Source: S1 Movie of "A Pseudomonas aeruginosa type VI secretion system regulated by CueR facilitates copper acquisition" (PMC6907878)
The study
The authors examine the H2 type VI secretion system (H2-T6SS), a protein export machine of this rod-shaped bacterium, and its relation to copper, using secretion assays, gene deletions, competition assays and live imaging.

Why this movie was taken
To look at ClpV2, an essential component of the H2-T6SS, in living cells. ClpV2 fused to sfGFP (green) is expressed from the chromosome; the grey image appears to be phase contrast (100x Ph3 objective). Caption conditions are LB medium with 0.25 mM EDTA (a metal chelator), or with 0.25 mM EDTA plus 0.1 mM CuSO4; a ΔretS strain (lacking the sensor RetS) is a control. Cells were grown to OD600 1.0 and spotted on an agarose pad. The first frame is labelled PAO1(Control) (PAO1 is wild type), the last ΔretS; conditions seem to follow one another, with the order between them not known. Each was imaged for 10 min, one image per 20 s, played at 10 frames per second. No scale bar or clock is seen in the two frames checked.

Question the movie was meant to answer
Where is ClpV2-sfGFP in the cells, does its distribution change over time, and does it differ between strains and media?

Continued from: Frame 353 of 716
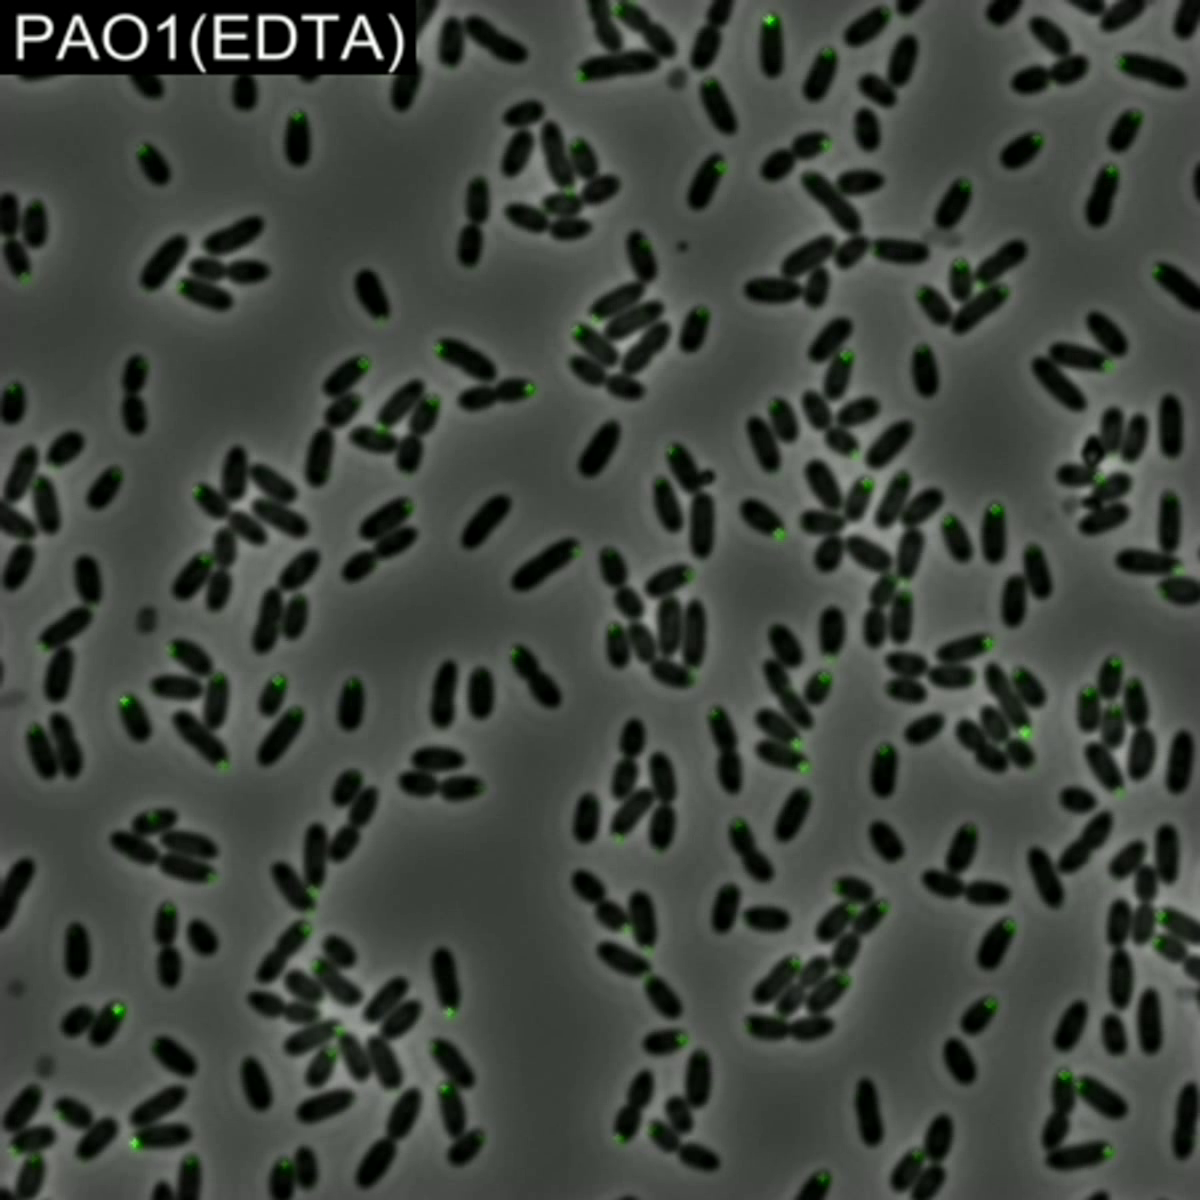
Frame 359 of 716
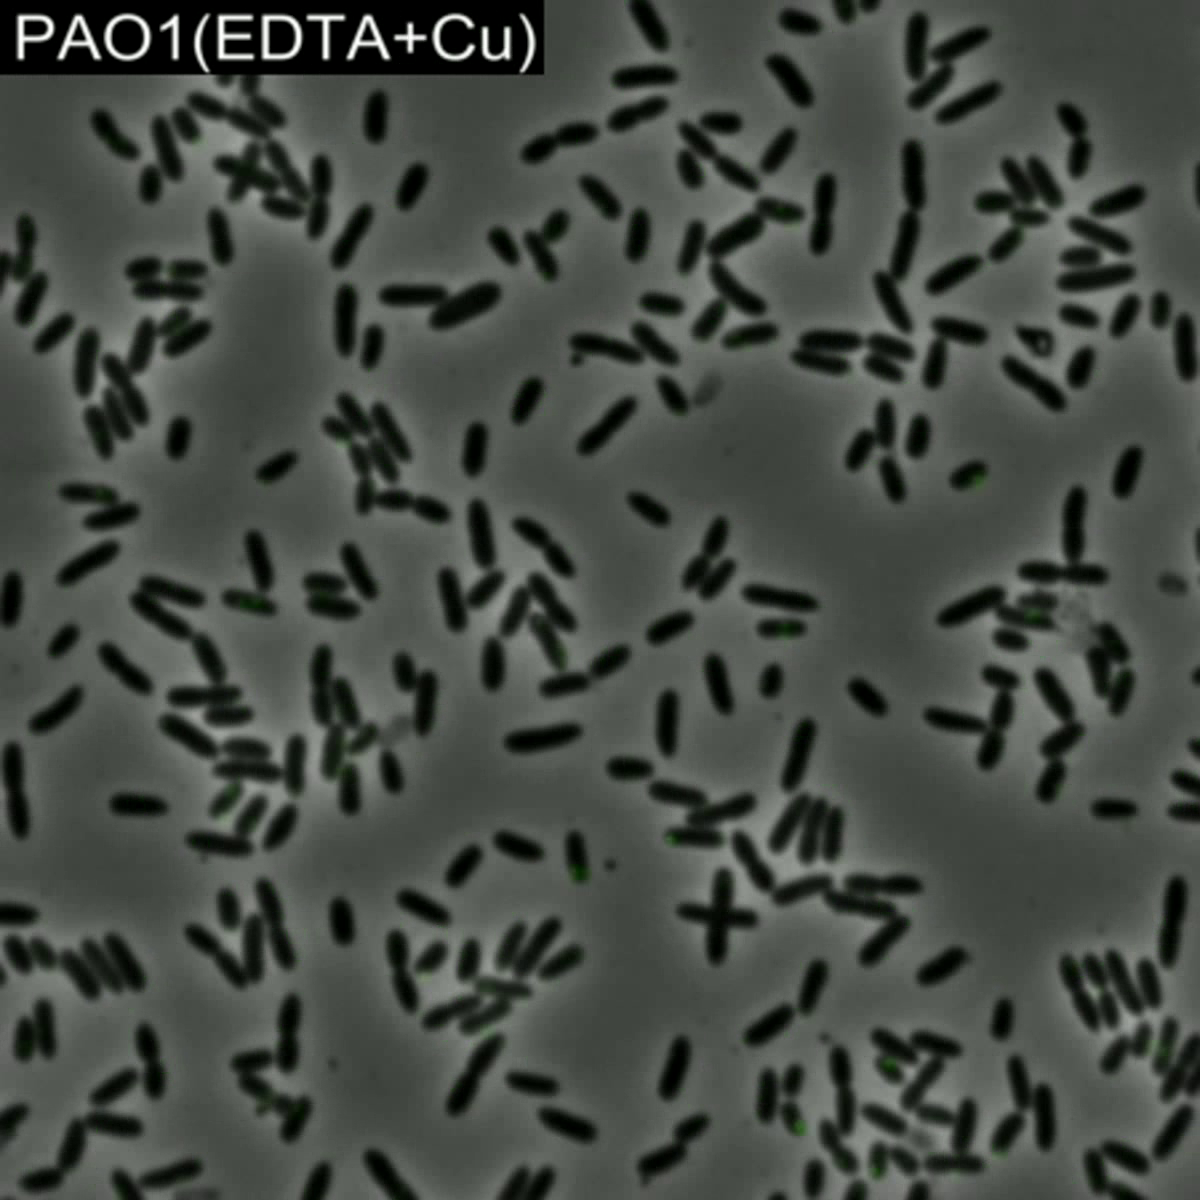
Adding copper alongside EDTA largely removes the polar ClpV2-sfGFP pool. This is a separate PAO1 population, so it shows a difference between conditions, not foci dissolving. Only about 15% of separable rods carry a detectable focus, against roughly three quarters in EDTA at the start. Those that remain are weak, and nearly half lie along the rod rather than at a pole. Bleaching cannot explain this, because these cells are at the start of their imaging, yet look dimmer than EDTA cells near the end of theirs, if displayed alike.

Copper starvation is therefore the likely trigger for ClpV2 accumulation. Copper would occupy up to 40% of the EDTA and so could also spare other metals and the outer membrane, but a companion movie argues against that as the main cause: the same concentration of zinc, another tight EDTA ligand, leaves foci in well over half the rods, as does calcium. In another companion movie, deleting the copper-sensing regulator CueR gives foci in about half the rods without EDTA, and restoring *cueR* removes them. Copper-loaded CueR probably keeps H2 expression low. Lower ClpV2 abundance and failure to gather at poles could both contribute here. A few pale, apparently lysed cells are present, but most rods are intact, so widespread death does not explain the loss.

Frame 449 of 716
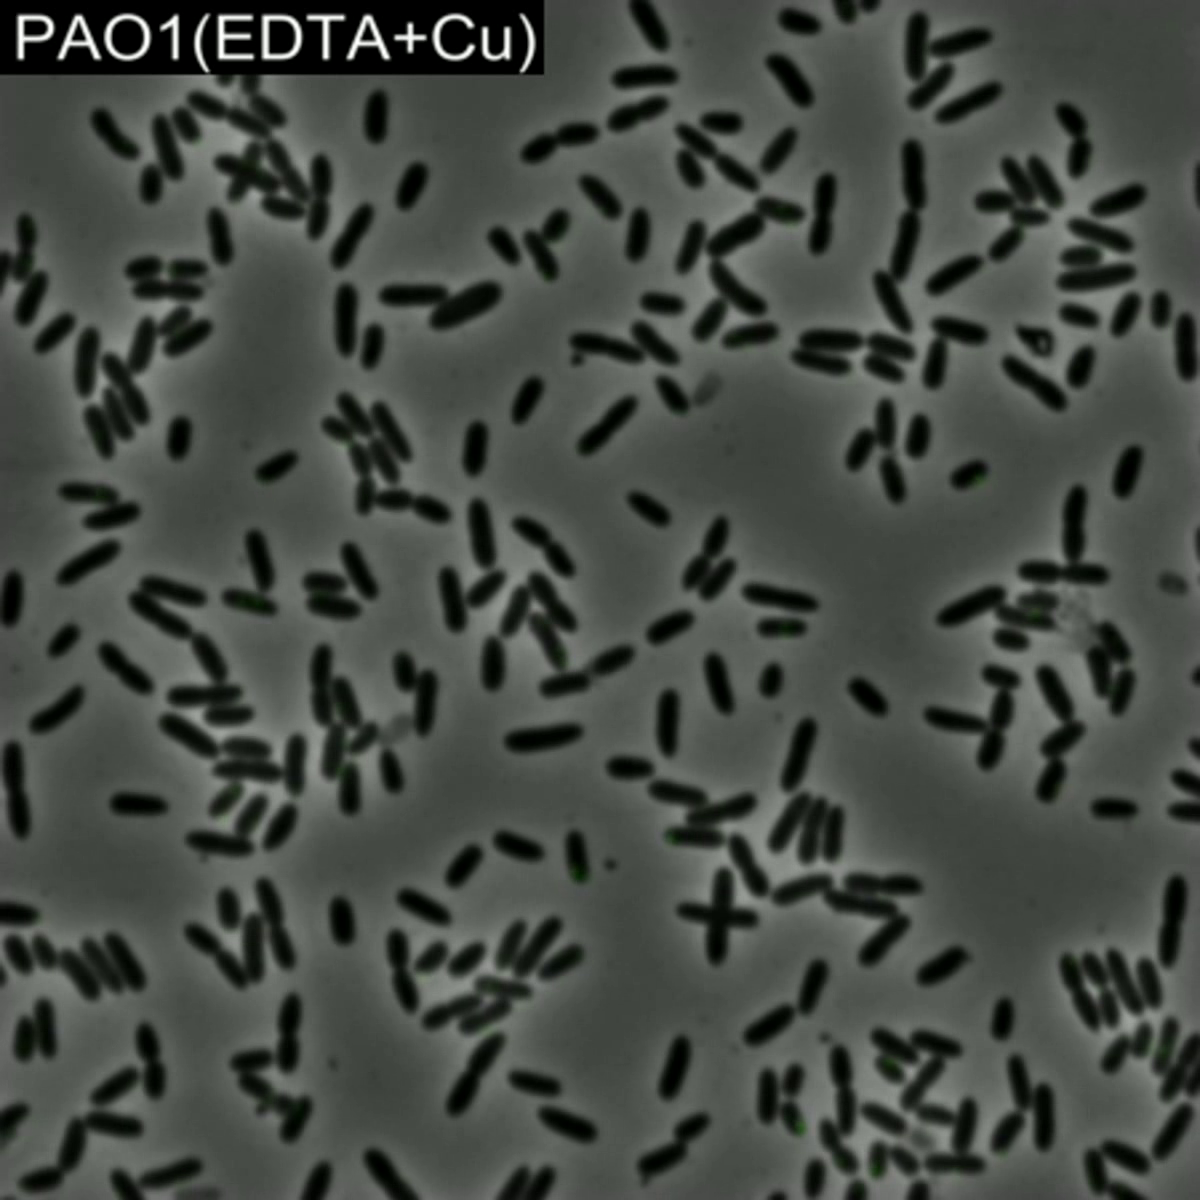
With copper added to the EDTA medium, ClpV2-sfGFP stays low for about half of this condition, or five minutes. No rod that lacked a focus gains a clear one, and the few weak foci, some at a pole and others along the rod, keep their positions while losing about a fifth of their signal. Copper therefore seems to change how much ClpV2 accumulates, or in how many cells, rather than making foci turn over faster: the remaining ones are as fixed as those in EDTA alone. Shared fading again suggests bleaching without detectable replacement, although slow loss of protein could contribute. The few positive cells may hold ClpV2 made before sampling, or reflect cell-to-cell variation in H2 expression.

One rod within a loose ring of cells turns in several steps, by almost 40° over about a minute and a half, and then keeps its new angle, so the pad does not hold every cell rigidly. A pilus or flagellum could have turned it, but so could passive release from the agarose. No further lysis or clear elongation appears.

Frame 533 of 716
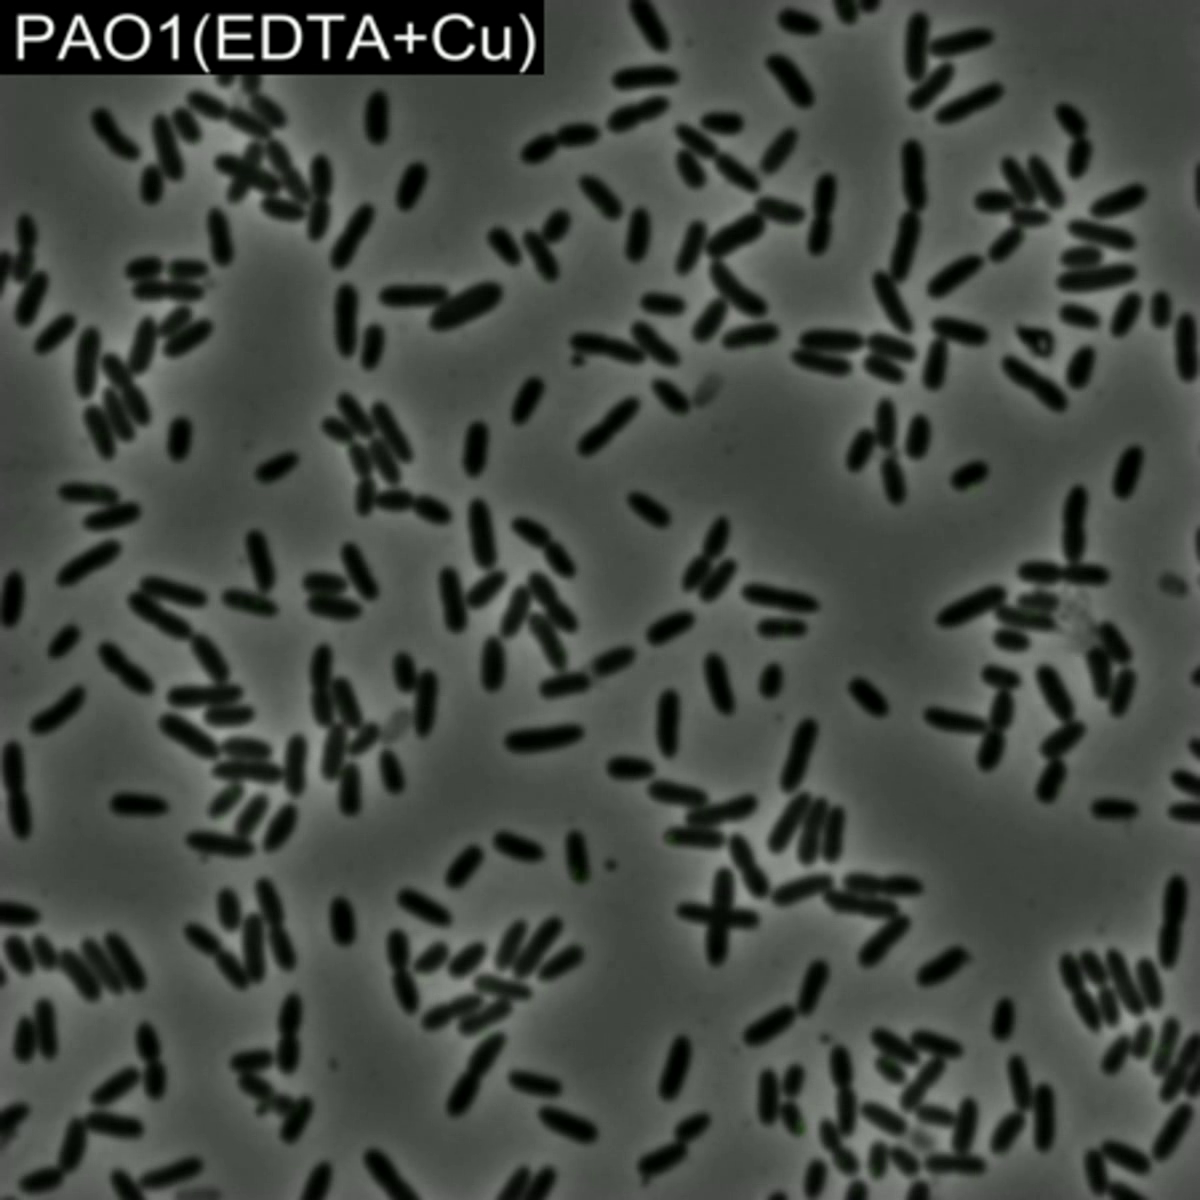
The cells given copper with EDTA still build no visible new ClpV2 assemblies as this condition nears its end. Rods that lacked a focus remain without one, and the few weak ClpV2-sfGFP spots, such as the one at the end of an isolated short rod, stay in place and fade further. The low signal is therefore not a brief lull. It fits low ClpV2 abundance with little replacement, although on a pad where cells barely grow, new synthesis and GFP maturation could be too slow to detect.

The pale, apparently lysed cells and the debris beside one cluster persist without spreading, and their intact neighbours gain no foci. In other work, lysis of kin acts as a danger signal that raises H1-T6SS activity through the Gac/Rsm pathway. No comparable H2 response is visible here, but the lysis preceded this interval, and ten minutes may be too short for induction.

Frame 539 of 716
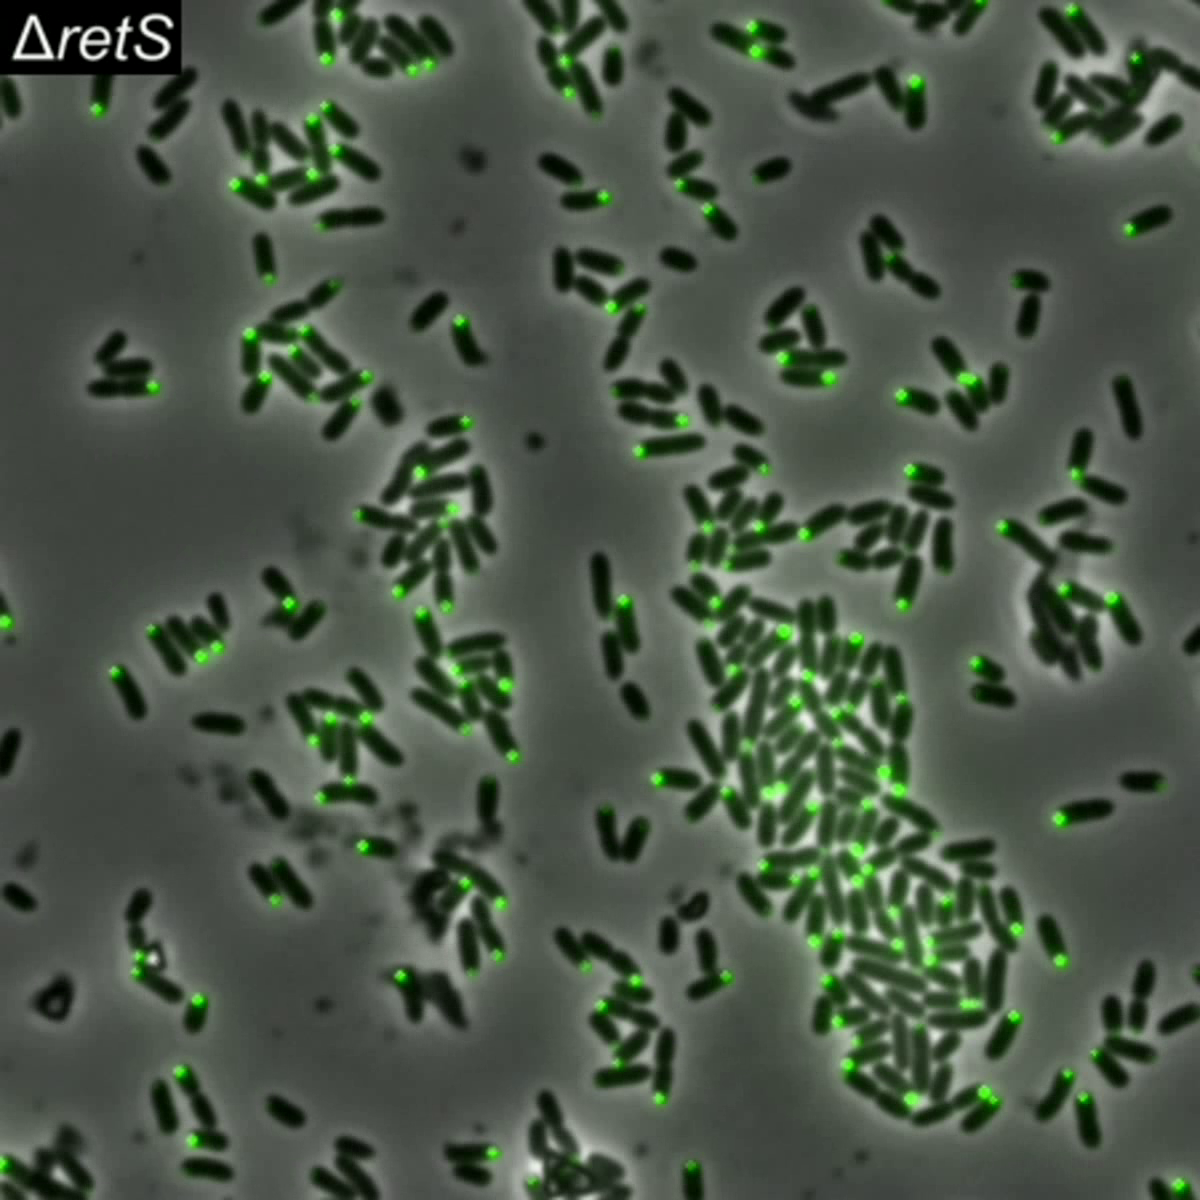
Loss of RetS lets *P. aeruginosa* build abundant ClpV2 assemblies: in this separate ΔretS population, about half of the separable rods carry a bright, compact ClpV2-sfGFP focus, usually one at a single pole, while others have little or none. In other work, RetS holds back the Gac pathway. Without it, the small RNAs RsmY and RsmZ rise and titrate RsmA, relieving repression of T6SS transcripts (PMC11323562). The one-pole layout matches that in EDTA, whether accumulation comes from chelation or from this regulatory route. Abundance alone does not dictate it, though: in a companion movie, rods lacking CueR also make many foci, and nearly half lie away from the poles. Uneven signal among siblings persists, so derepression does not give every cell a visible focus.

Foci occur in isolated rods as well as the dense raft, so neighbour contact is not required. The rod bodies, even isolated ones, also fluoresce above their surroundings and more than in EDTA, so a diffuse ClpV2 pool accompanies the foci; out-of-focus light from neighbours probably adds to it in the raft. The raft and clumps might reflect the extra exopolysaccharide ΔretS strains make, or just uneven spotting. A single view cannot separate firing machines from a stable polar pool.

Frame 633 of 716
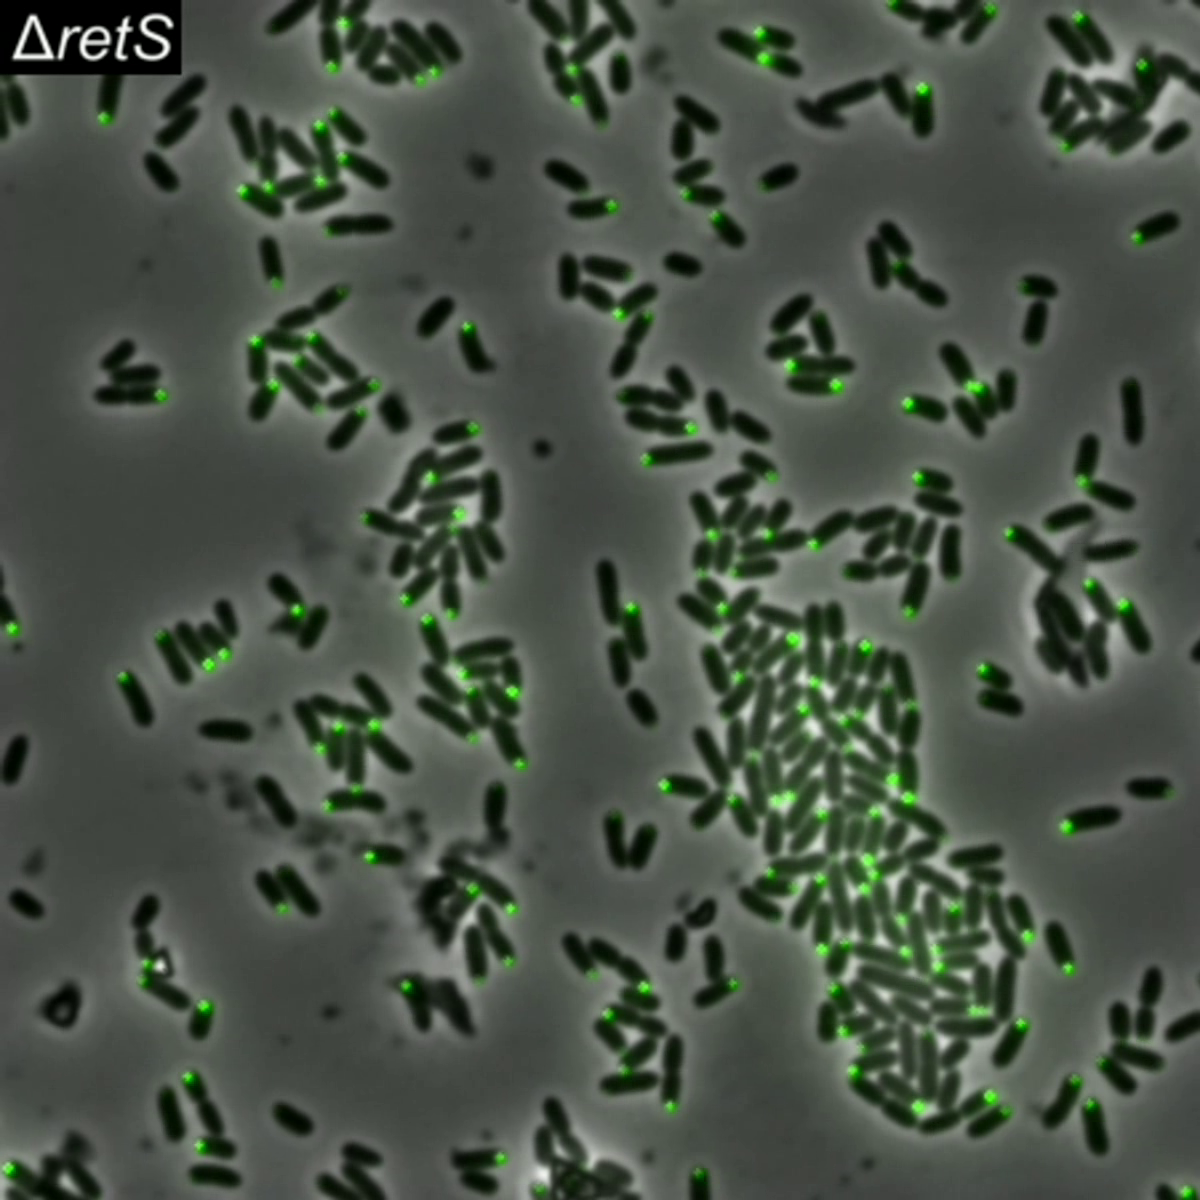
The ΔretS cells keep their ClpV2 at the same poles for about five minutes, so losing RetS appears to raise the amount of ClpV2 without making its foci visibly more dynamic. The foci I can follow, both in single rods and along the raft's edge, neither switch poles nor split. They dim together: those not at the display's ceiling lose about a quarter of their signal, much as in EDTA, which is again consistent with bleaching. Even with the regulatory brake removed, then, I see no clear cycle of firing and recovery. A stable polar pool fits better, although rapid exchange of molecules or firing between images could be missed. Movement would be detectable at this sampling rate: in a companion movie, a rod lacking CueR shows a focus that shifts from one end to the other between successive images.

In one loose clump, a rod swings round with its focus still at its end, and a neighbour later shifts outward. ClpV2 therefore travels with the cell, as expected if it is held at the pole. Motility or release of local crowding could have moved them. Elsewhere the cells, including those pressed together in the raft, show no clear growth, new lysis or new foci.

